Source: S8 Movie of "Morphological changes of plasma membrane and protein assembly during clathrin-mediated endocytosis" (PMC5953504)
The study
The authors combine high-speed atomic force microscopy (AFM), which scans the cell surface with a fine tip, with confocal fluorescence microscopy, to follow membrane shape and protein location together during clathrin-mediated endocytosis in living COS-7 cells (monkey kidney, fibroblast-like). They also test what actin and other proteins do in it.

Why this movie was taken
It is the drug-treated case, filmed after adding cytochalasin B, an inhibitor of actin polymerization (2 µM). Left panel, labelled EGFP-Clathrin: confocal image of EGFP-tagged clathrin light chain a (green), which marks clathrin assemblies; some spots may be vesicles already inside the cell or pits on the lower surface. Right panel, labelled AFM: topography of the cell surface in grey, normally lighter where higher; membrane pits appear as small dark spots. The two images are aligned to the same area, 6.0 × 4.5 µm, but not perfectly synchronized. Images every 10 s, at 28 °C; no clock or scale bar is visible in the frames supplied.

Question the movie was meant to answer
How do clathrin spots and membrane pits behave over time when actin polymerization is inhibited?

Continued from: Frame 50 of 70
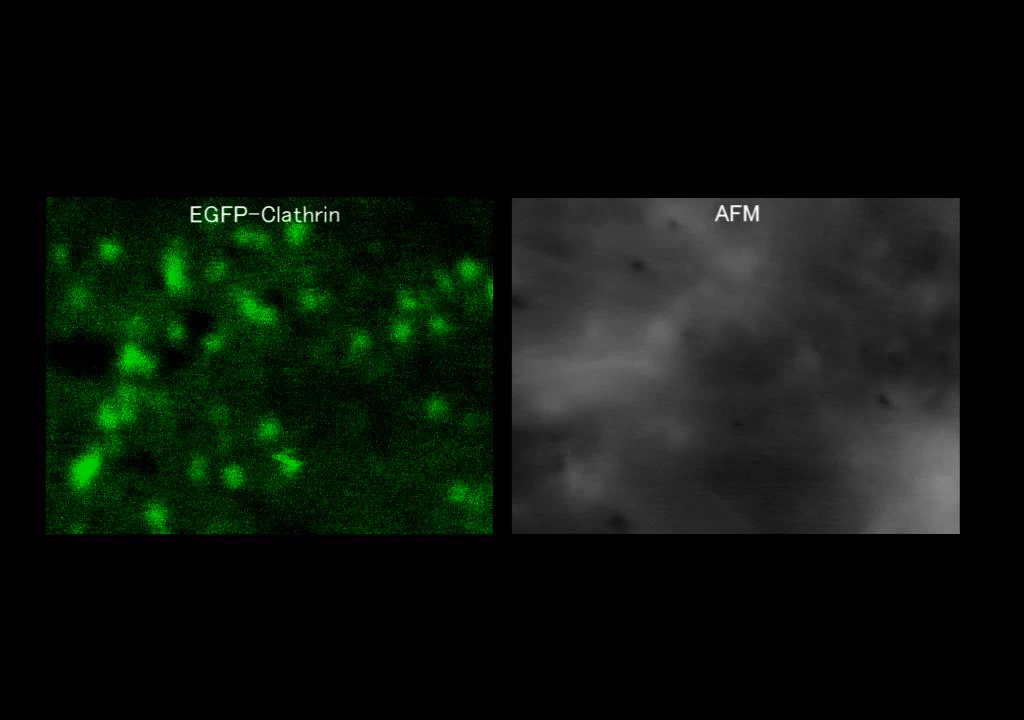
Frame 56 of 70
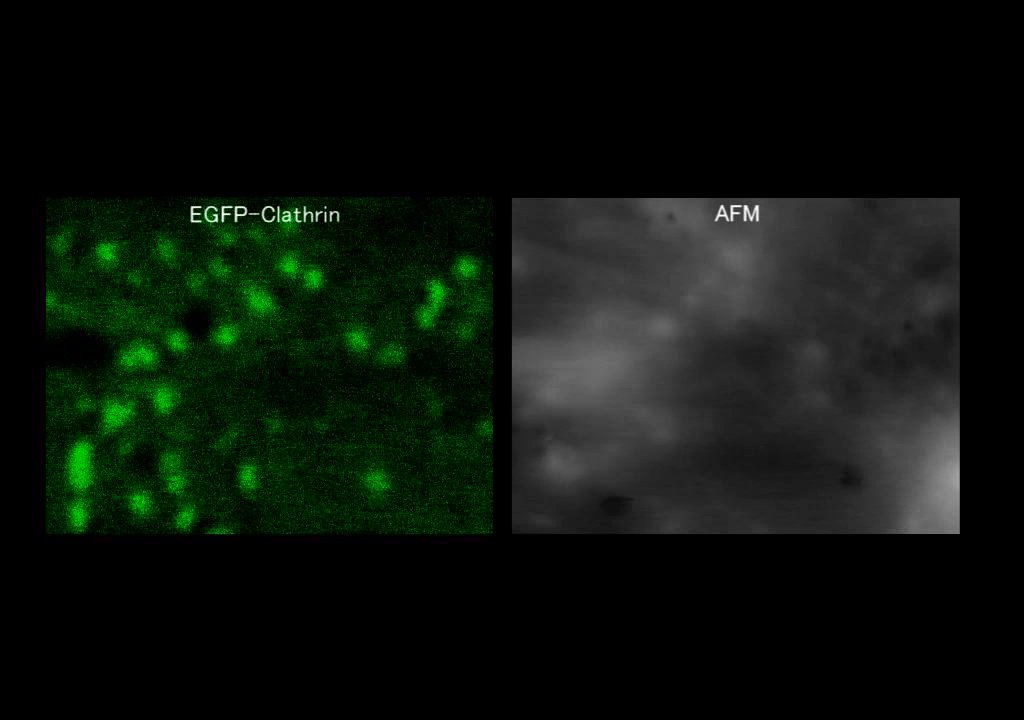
Pit closure still appears to proceed without actin polymerization, since two openings are lost well before their clathrin. The pit above the lower-middle site is undetectable after 20 s, and its bright coat fades over the following 20 s. The right-hand pit is lost within 10 s; its coat stays bright for at least 10 s more, then fades. No bulge covers either site. The upper-left pit, formed where coats merged, shrinks as its clathrin dims, so flattening remains possible there.

A pit beneath the upper bump stays open for about 40–50 s, is most distinct at the end, then fades within 10–20 s just as its clathrin brightens, perhaps because the coat is still growing as the neck closes. Farther up on the right, a small pit opens between two clathrin spots and stays open.

At lower right, faint clathrin precedes a dip by about 10 s, then coat and pit strengthen together. The lower-edge pit instead stays open and widens to roughly 0.4 µm while a second clathrin spot appears nearby. It may be a slow pit fed by neighbouring coats, or adjacent pits joining.

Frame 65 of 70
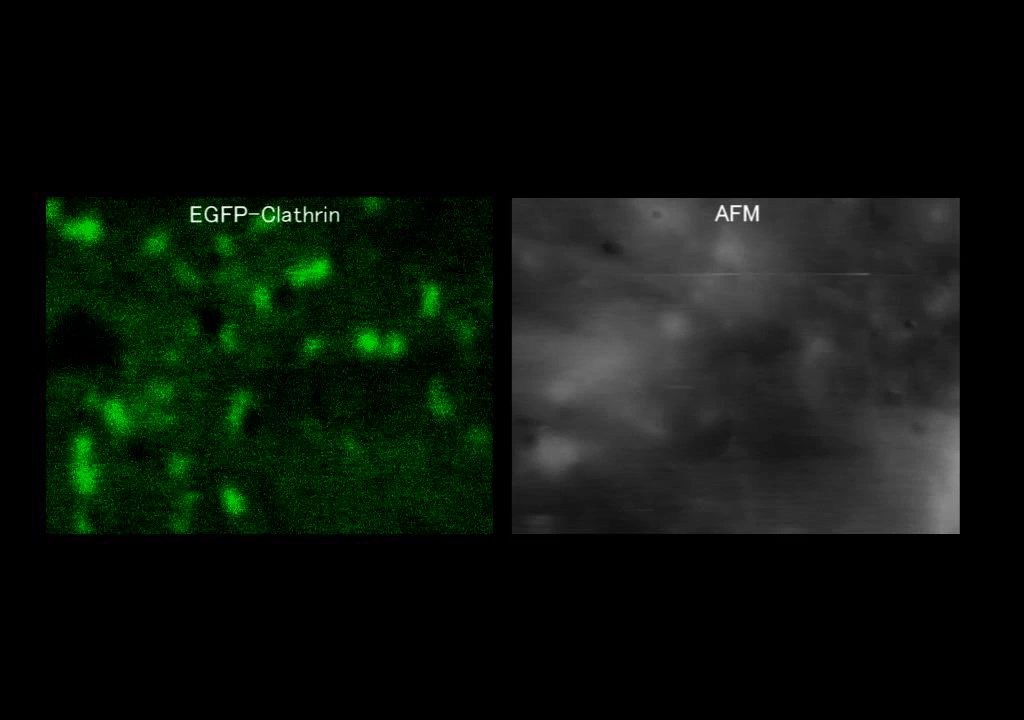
Without actin polymerization, the cell clears its widened lower-edge pit, so that site was slow rather than stalled. The opening narrows within 10 s, fades, and is undetectable by 40 s, about 120 s after it opened. Its coat is still bright 10 s later but disappears over the next 10 s, the clearest sign here of closure followed by abrupt uncoating or inward movement. The lower-right pit, whose outline turns irregular and streaky as the tip crosses it, is lost over a similar time, after shifting about 0.3 µm along with its coat. Its coat also stays bright for at least 10 s after the opening is gone and then disappears, so closure is the better reading there as well. I see no bulge over either site.

At upper left, a dip appears beside clathrin that was already present and becomes a distinct pit over about 40 s, so initiation and bending continue. At right, clathrin brightens before a faint nearby dip, perhaps another early pit. The small right-hand pit above it stays open for the whole 90 s.

Two clathrin spots near the upper bump merge into a brighter, elongated patch without an opening, so coalescence need not produce a pit; this patch may be internal.

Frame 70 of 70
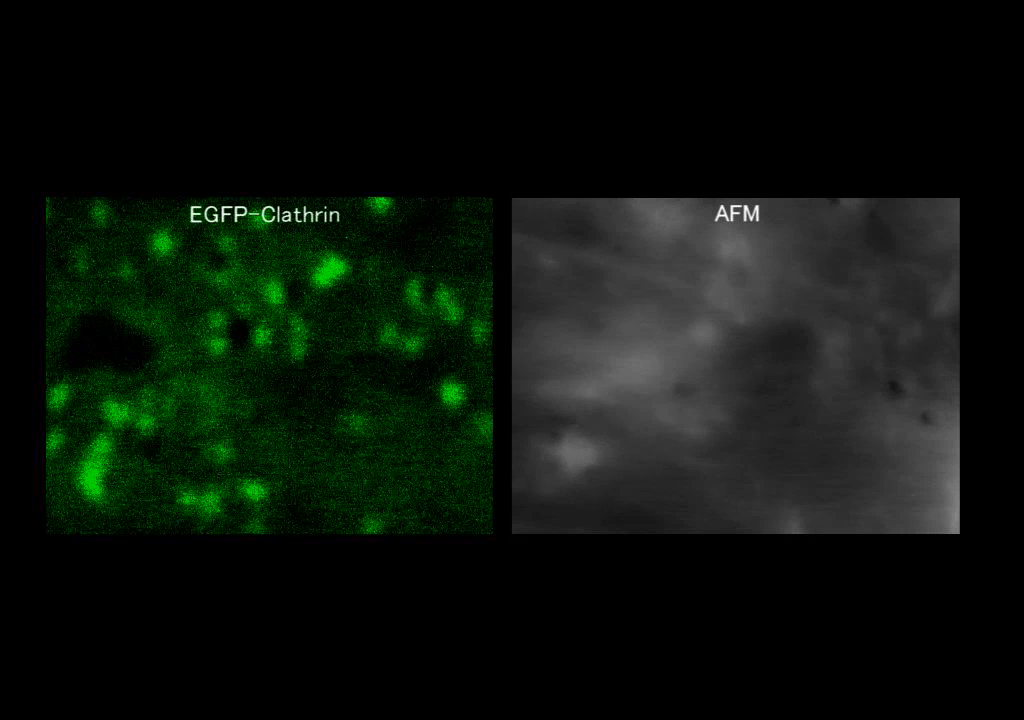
Without actin polymerization, the cell is still both starting and losing pits as the movie ends. The early dip at right is now a distinct pit with a second one close by. The clathrin between them condenses from a dim, elongated patch into one bright round spot over the same 50 s, so a single coat may be feeding both, or one pit may carry little visible clathrin. A small pit also probably opens over persistent clathrin at the top edge.

The upper-left pit stays prominent until it vanishes within the last 10 s, its coat still bright. That fits closure, but the movie ends before any uncoating. The long-lived right-hand pit fades over about 30 s, after about 150 s open, while nearby clathrin spreads around a small cytosol-excluding gap, so closure and flattening both remain possible. No bulge covers either site.

Across the movie, coat assembly, bending and probably closure persist under drug, but almost always without the bulge that covers most closing pits in untreated cells. Pits last about as long as in an untreated cell filmed the same way; how many of the losses are productive, AFM cannot say.

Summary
In this COS-7 cell, clathrin coats assemble on the inner face of the plasma membrane and help bend it into pits, which close to release vesicles that then shed their coats. With cytochalasin B blocking actin polymerization, the cell kept turning pits over for the full 690 s: about five were open at the start and about two dozen more opened. Clathrin usually preceded a detectable opening, by about 50 s for the first new pit, and several coats brightened as their pits deepened. Most pits stayed open 50–160 s, typically about 100 s; two present at the start lasted at least 210 and about 270 s. Losses outpaced openings at 170–230 s, then pit formation recovered by 290 s. Three losses followed at 340–390 s, with clathrin outlasting each opening before fading, as expected for closure then uncoating or inward movement. A pit that had widened by 550 s was gone by 590 s, and new pits were present at 690 s. Many clathrin spots never matched a pit; the mobile clusters are probably endosomal.

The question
Under drug, clathrin spots still form, brighten and fade, and pits open and disappear. Pits at frames 18, 35, 50 and 70 are largely different ones, so endocytic sites are not globally stalled. The best evidence for closure is clathrin outlasting the opening, in frames 18–24, 35–47, 50–56 and 56–65. What is missing is the membrane bulge. In the study's untreated cell, filmed at the same interval, a bright bulge 20–40 s long covers most closing pits; here none clearly does, except possibly the raised rim of the oldest pit. Other work finds such bulges at most closing pits in COS-7 cells and shows that they need N-WASP and the Arp2/3 complex (PMC10393992). Open lifetimes are similar in the two movies, and this cell forms roughly twice as many pits, as also reported after Arp2/3 inhibition, but one cell each cannot prove a drug effect. AFM cannot show scission, and some losses could be flattening.

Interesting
1. Pits and their coats travel together by 0.3–0.6 µm (frames 35–50 and 56–65), whereas pits in the untreated cell shift no more than about 0.3 µm over their whole detectable life. In frames 35–50 the surrounding surface moves the same way, by anything from a third to all of the pit's distance, so membrane flow, partly beside a rising lower-right corner, explains some of it and loosened anchorage may explain the rest. I am sure of the shared movement, less of the cause; tip drag is possible. Test by tracking coats and surface beads with and without drug, and with and without AFM scanning.

2. Neighbouring clathrin spots merge as a pit becomes clear (frames 44–50), and a widened pit gains a second spot nearby (frame 56). Coats may coalesce or share one invagination. Confidence is moderate, since confocal blur merges close spots. Test with super-resolution imaging or correlative electron microscopy.

3. Clathrin partly encircles cytosol-excluding gaps (frames 40–50, and near 70). A similar ring appears in the untreated cell, so it is probably not a drug effect. These may be vacuole-like endosomes with coated domains, or carriers crowding around organelles. Confidence is low to moderate. Test with Rab5, EEA1 or HRS markers, a lipid-droplet dye and z-stacks.

